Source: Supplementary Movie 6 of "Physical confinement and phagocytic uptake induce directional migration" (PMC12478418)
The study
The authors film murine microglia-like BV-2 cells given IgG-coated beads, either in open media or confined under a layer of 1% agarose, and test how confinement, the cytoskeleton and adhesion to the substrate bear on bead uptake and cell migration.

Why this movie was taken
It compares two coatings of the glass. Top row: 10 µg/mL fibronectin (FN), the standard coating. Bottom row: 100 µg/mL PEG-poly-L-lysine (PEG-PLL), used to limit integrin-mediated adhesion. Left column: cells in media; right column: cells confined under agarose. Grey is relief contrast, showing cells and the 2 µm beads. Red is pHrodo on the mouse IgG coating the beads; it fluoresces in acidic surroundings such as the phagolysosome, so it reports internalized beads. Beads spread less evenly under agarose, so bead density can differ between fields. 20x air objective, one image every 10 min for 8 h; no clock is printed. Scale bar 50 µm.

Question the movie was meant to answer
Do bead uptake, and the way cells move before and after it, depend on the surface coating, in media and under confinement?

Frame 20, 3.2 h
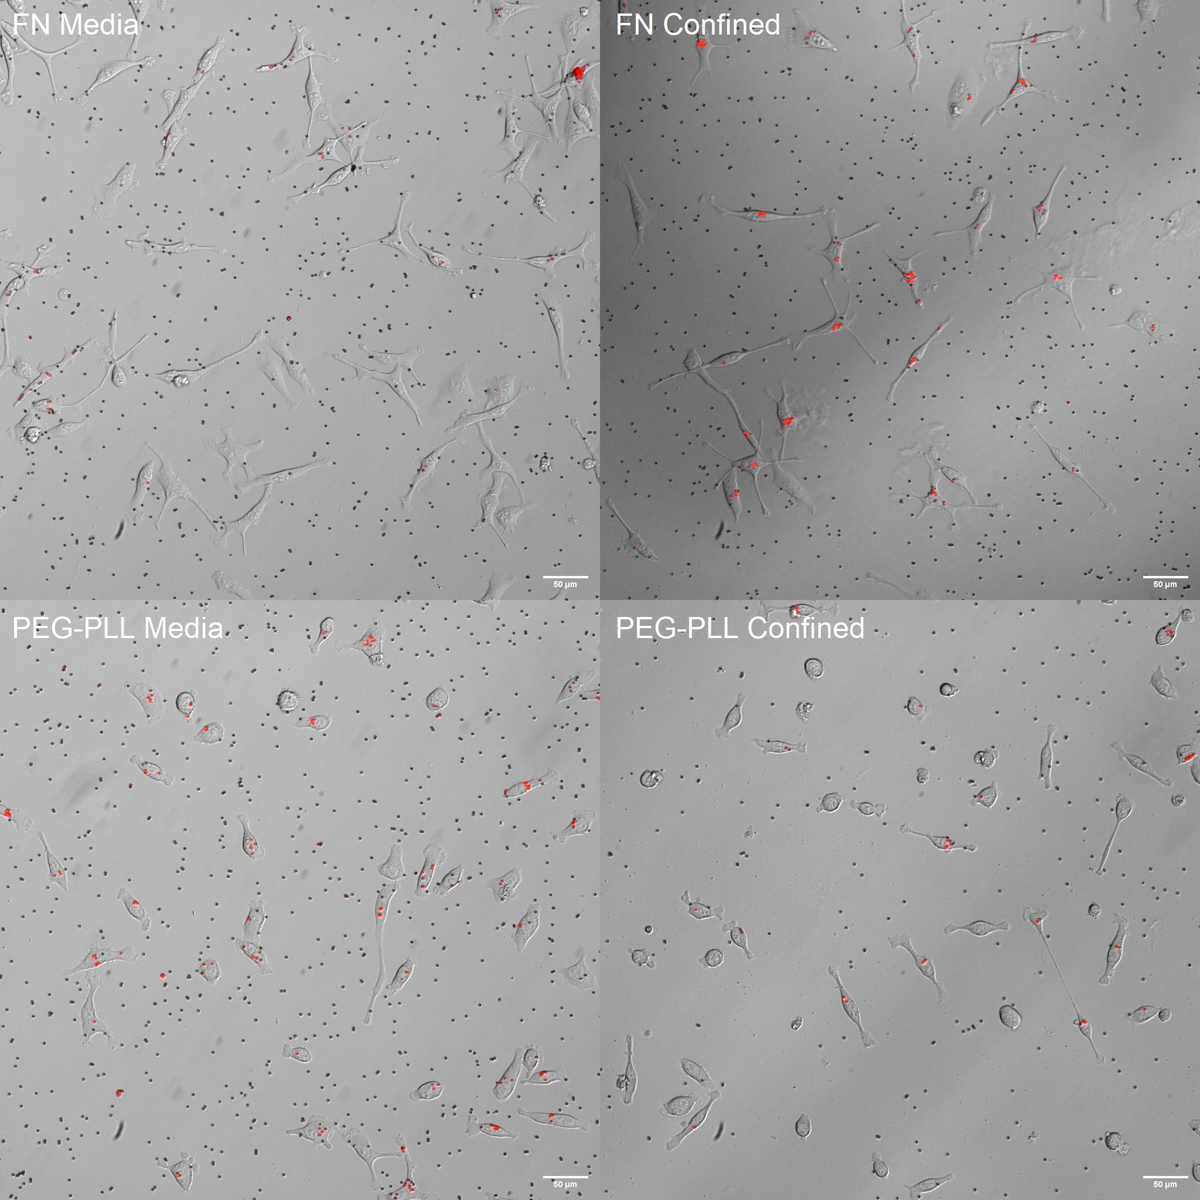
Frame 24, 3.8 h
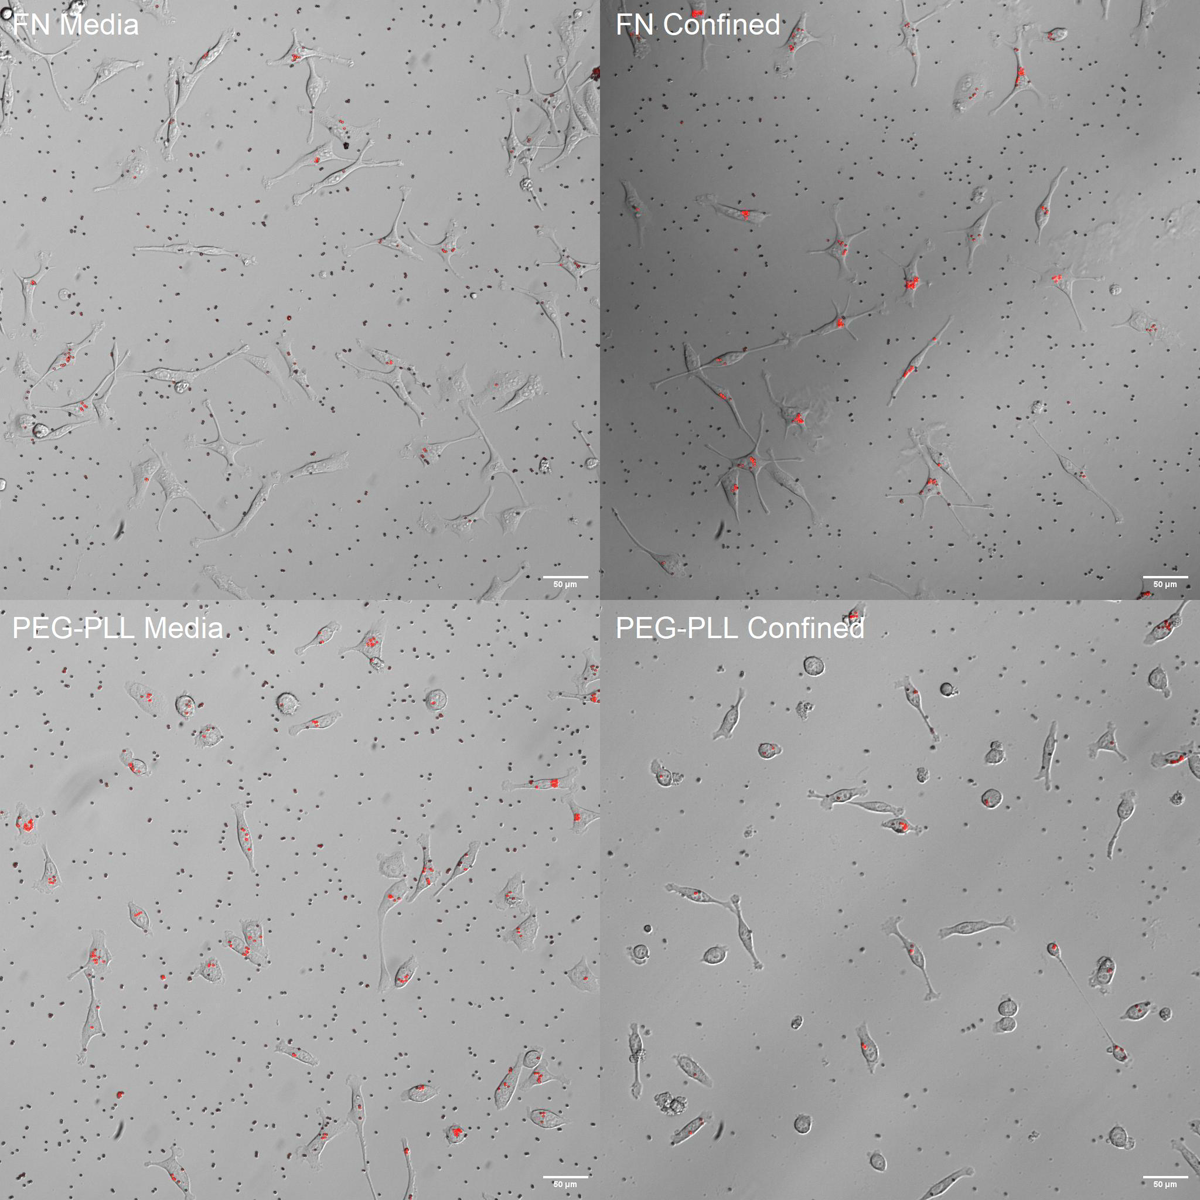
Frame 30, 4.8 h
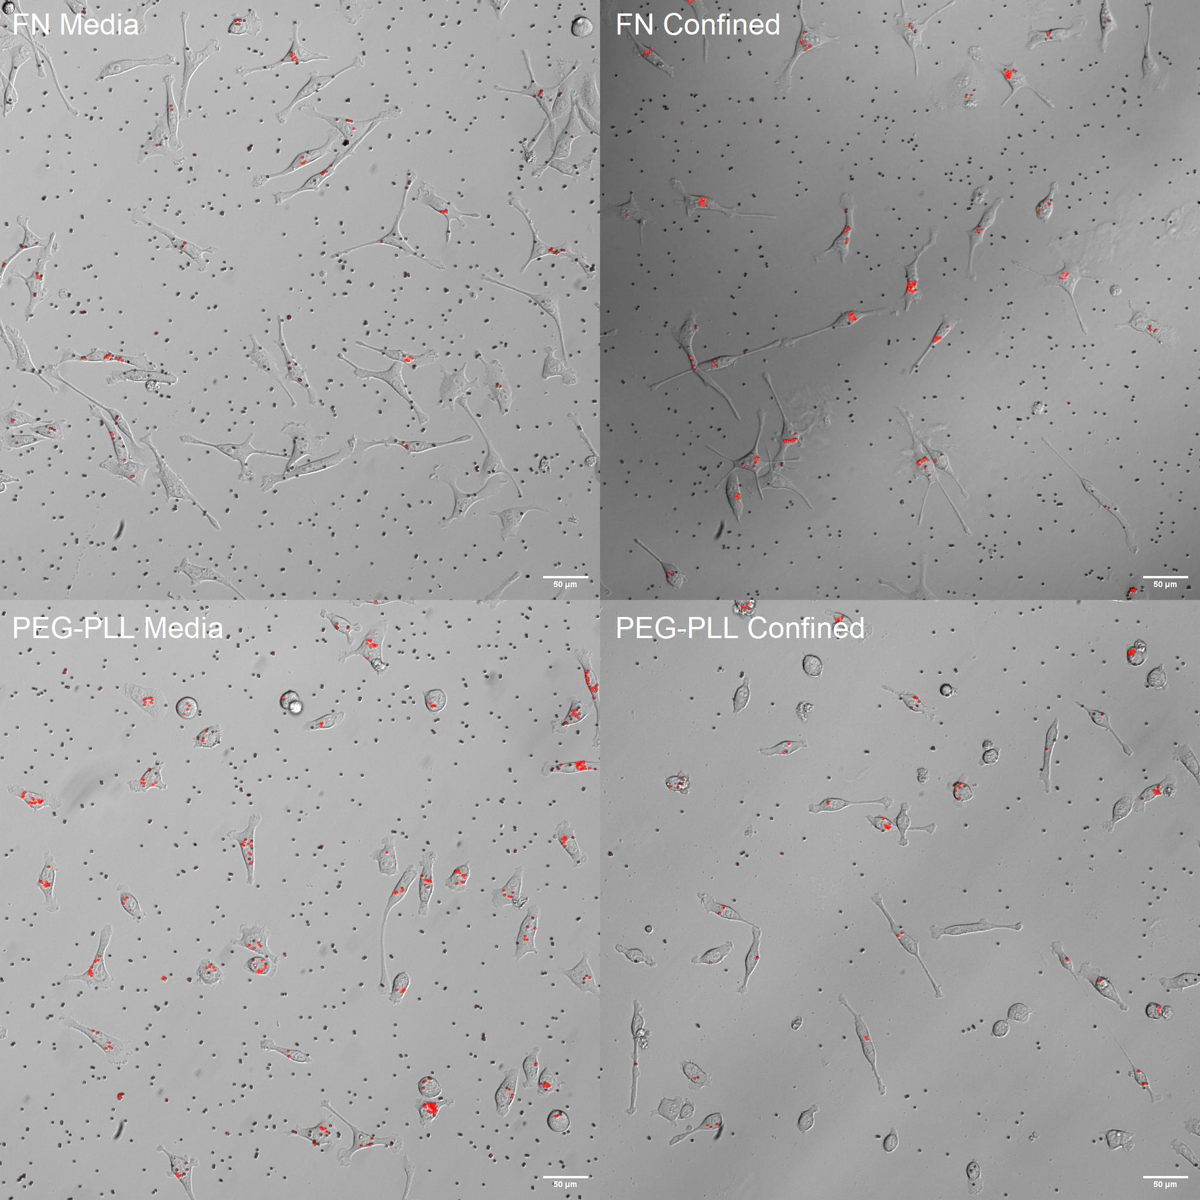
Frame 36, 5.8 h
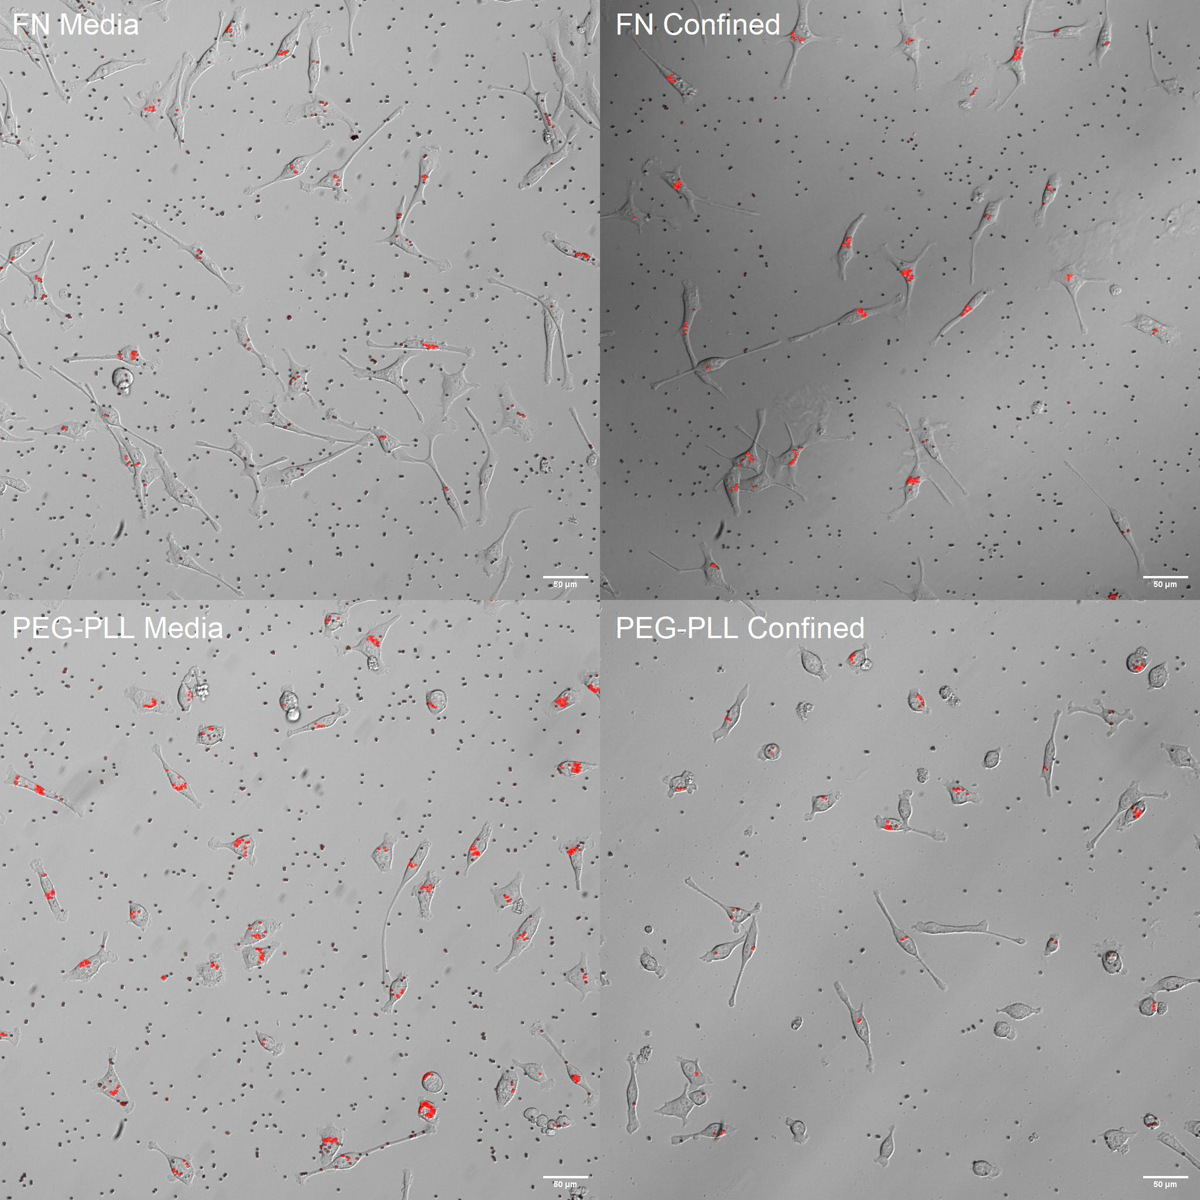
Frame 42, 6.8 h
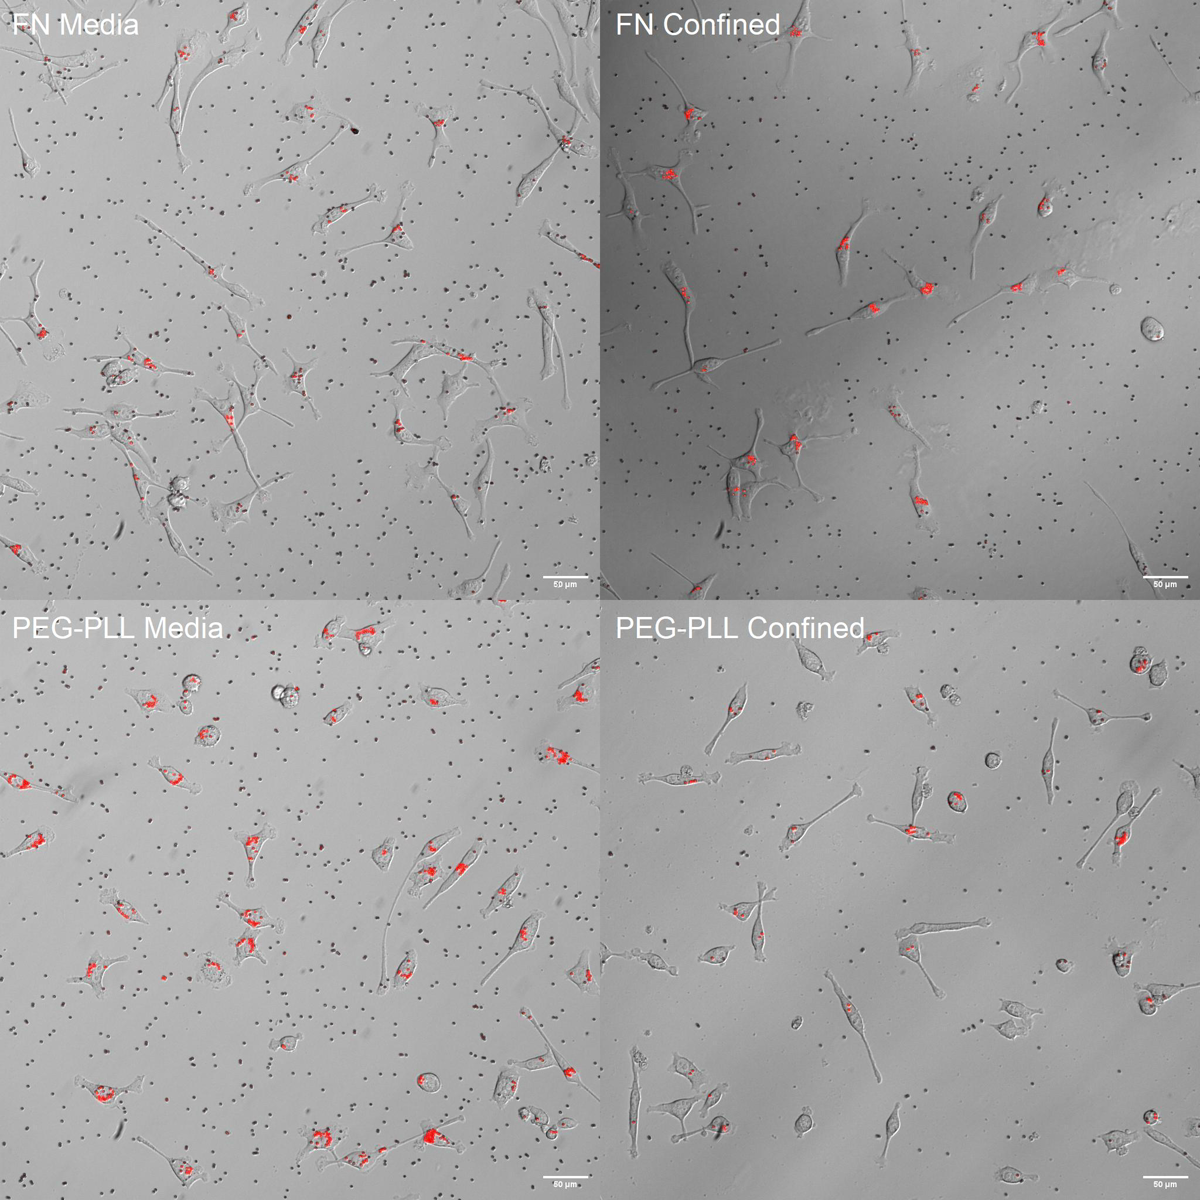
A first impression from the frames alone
A curved tail about 100-150 µm long stays fixed on the low-adhesion coating for over four hours. Between about 2.8 and 3.8 h a pHrodo-positive spindle shifts its body away and leaves a thin, curved tail. The tail's far tip then stays almost still from about 3.8 to 8.0 h, beside the same loaded neighbour, while most other long processes on PEG-PLL collapse within one or two frames. The curve suggests the tail is not under strong tension. It may be stuck along its length, stiffened by microtubules, or anchored to the neighbour. Such a stable process is unexpected on a coating meant to limit adhesion, and it points to local adhesive patches, deposited matrix or cell-cell anchorage. The notes do not describe it.

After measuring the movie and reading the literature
A crawling cell's long tail stays stuck
On a coating meant to reduce adhesion, one microglia-like cell crawled away while the end of its thin curved tail stayed in place for just over four hours, stretching the tail and cell to about 220 µm; similar long-lived processes are seen elsewhere in these movies.

What cannot be tested comes first: no adhesion, membrane or tubulin label, no laser cut and no inhibitor on PEG-PLL exists, so the cause of the anchorage is inferred. The claim covers one cell in one field.

The tail is real. In the PEG-PLL media panel a pHrodo-positive BV-2 cell that has stretched into a spindle by frames 12-16 moves up and right, leaving a thin trailing process. Its rear first extends, then pulls back about 30 px between frames 20 and 24; only then does it hold. In 26 of 26 frames from 24 to 49 (3.8-8.0 h) the flared foot remains near y=990-997 by eye, and the lower tail's midline moves about 2 px, with drift below 0.7 px. The body advances about 120 µm, and the foot-to-body path grows from about 105 to about 227 µm. It is a tail being drawn out, longer than the 100-150 µm first reported. A scratch is very unlikely.

What holds it? Probably not the neighbour, which separates and moves without the foot following. The lower part stays while the bend creeps up to 8.5 px towards the body. I read this as adhesion along the distal part with slow peeling or straightening. Against that, the overall bow increases with time, so a stiff tail clamped at its foot is not excluded.

Is it surprising on PEG-PLL? Only mildly. Cells in this panel spread and crawl within hours, so the coating is not fully non-adhesive. One further PEG-PLL cell, under agarose, keeps the tip of a shorter straight process for the same 4 h, and another long cell in the media panel lasts about 80 min. Processes in place for at least 2 h were flagged in both FN panels and in 3 of 4 other movies opened, but in 0 places in movie 1, cilengitide media and CK-666 media. The census flags fewer on PEG-PLL (2 and 1, against 11 and 21 on FN). That favours the first reader's view that persistence is unusual there, but the census missed known cases, so neither direction is established.

The paper plots uptake, phagosomes, persistence, velocity and distance for this coating, not tails. The nearest opened paper, PMC10427406, shows macrophages elongating over pLL-PEG with an attached rear, on FN patterns; PMC4848558 cites very long tails after Rho loss. What is left is one well-resolved example of a known behaviour. A blinded count of tail lifetimes across fields, with adhesion labels and a laser cut, would decide mechanism and coating dependence.

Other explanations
1. Held only at the foot, curve kept by microtubule stiffness: about 15%. For: bow does not fall. Against: lower rows move about 2 px while upper rows move up to 8.5 px, though a stiff rod clamped at the foot could also give this. Needs nocodazole or tubulin label; not runnable.
2. A specific FN-contaminated or defective patch: about 8%. FN was added to other wells of the plate. Not testable here.
3. Anchored to the loaded neighbour: about 4%. For: they stay close. Against: clear gaps (e.g. frames 24, 29, 33, 37, 49) and neighbour shifts without the foot following.
4. Scratch, debris or dead remnant: under 2%. Contrast mostly absent early; continuous with the cell; beads at the foot shift along it and look red late.
5. Several short-lived processes replacing one another: under 1%. Continuous in 26 of 26 frames.

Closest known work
Nearest, PMC10427406 (opened, keyword passages): macrophages on pLL-PEG/FN patterns extend and crawl over PEG with a distinct uropod while part of the cell stays on FN, using podosomes; cells that lose FN contact round up in 11.9 ± 5.8 min. Same: macrophage-lineage cells elongating over PLL-PEG with an attached rear. Differs: patterned FN there, unpatterned coating here. Left as new: only one hours-long pinned tail on unpatterned PEG-PLL, in a BV-2 cell.
PMC4848558 (opened, keyword passages): cites the authors' finding that macrophages lacking RhoA and RhoB have exceedingly long trailing ends while the body moves faster. Same: unretracted tail, advancing body. Differs: genetic Rho loss.
Not opened, abstracts only: PMC3522597 (CD82, elongated tails); PMC4250916 and PMC5415568 (rod microglia).

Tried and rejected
Automatic foot detection failed beside beads and the neighbour; replaced by eye on drift-corrected crops and midline rows.
Whole-panel phase correlation jumped 3.7 px; the fixed debris mark does not.
Persistence census: segments of 2 h or more flagged: FN media 11, FN confined 21, PEG-PLL media 2, PEG-PLL confined 1; of 4 h or more: 1, 7, 1, 0. Taken at face value this supports the first reader (PEG-PLL processes are shorter-lived), against my 'ordinary' reading. But it fails its positive controls: it caught only part of the index tail at 2-3 h, missed the 4 h process in a check, and its one 4 h PEG-PLL media hit lies beside an out-of-focus smear, not on the tail. So no rate comparison is claimed either way.
Bead retention: 47% of beads re-found after 60 min on PEG-PLL media, 43% on FN media, 40% PEG-PLL confined, 75% FN confined, chance 1-3%. Media coatings look alike; it says nothing specific about cell adhesion.

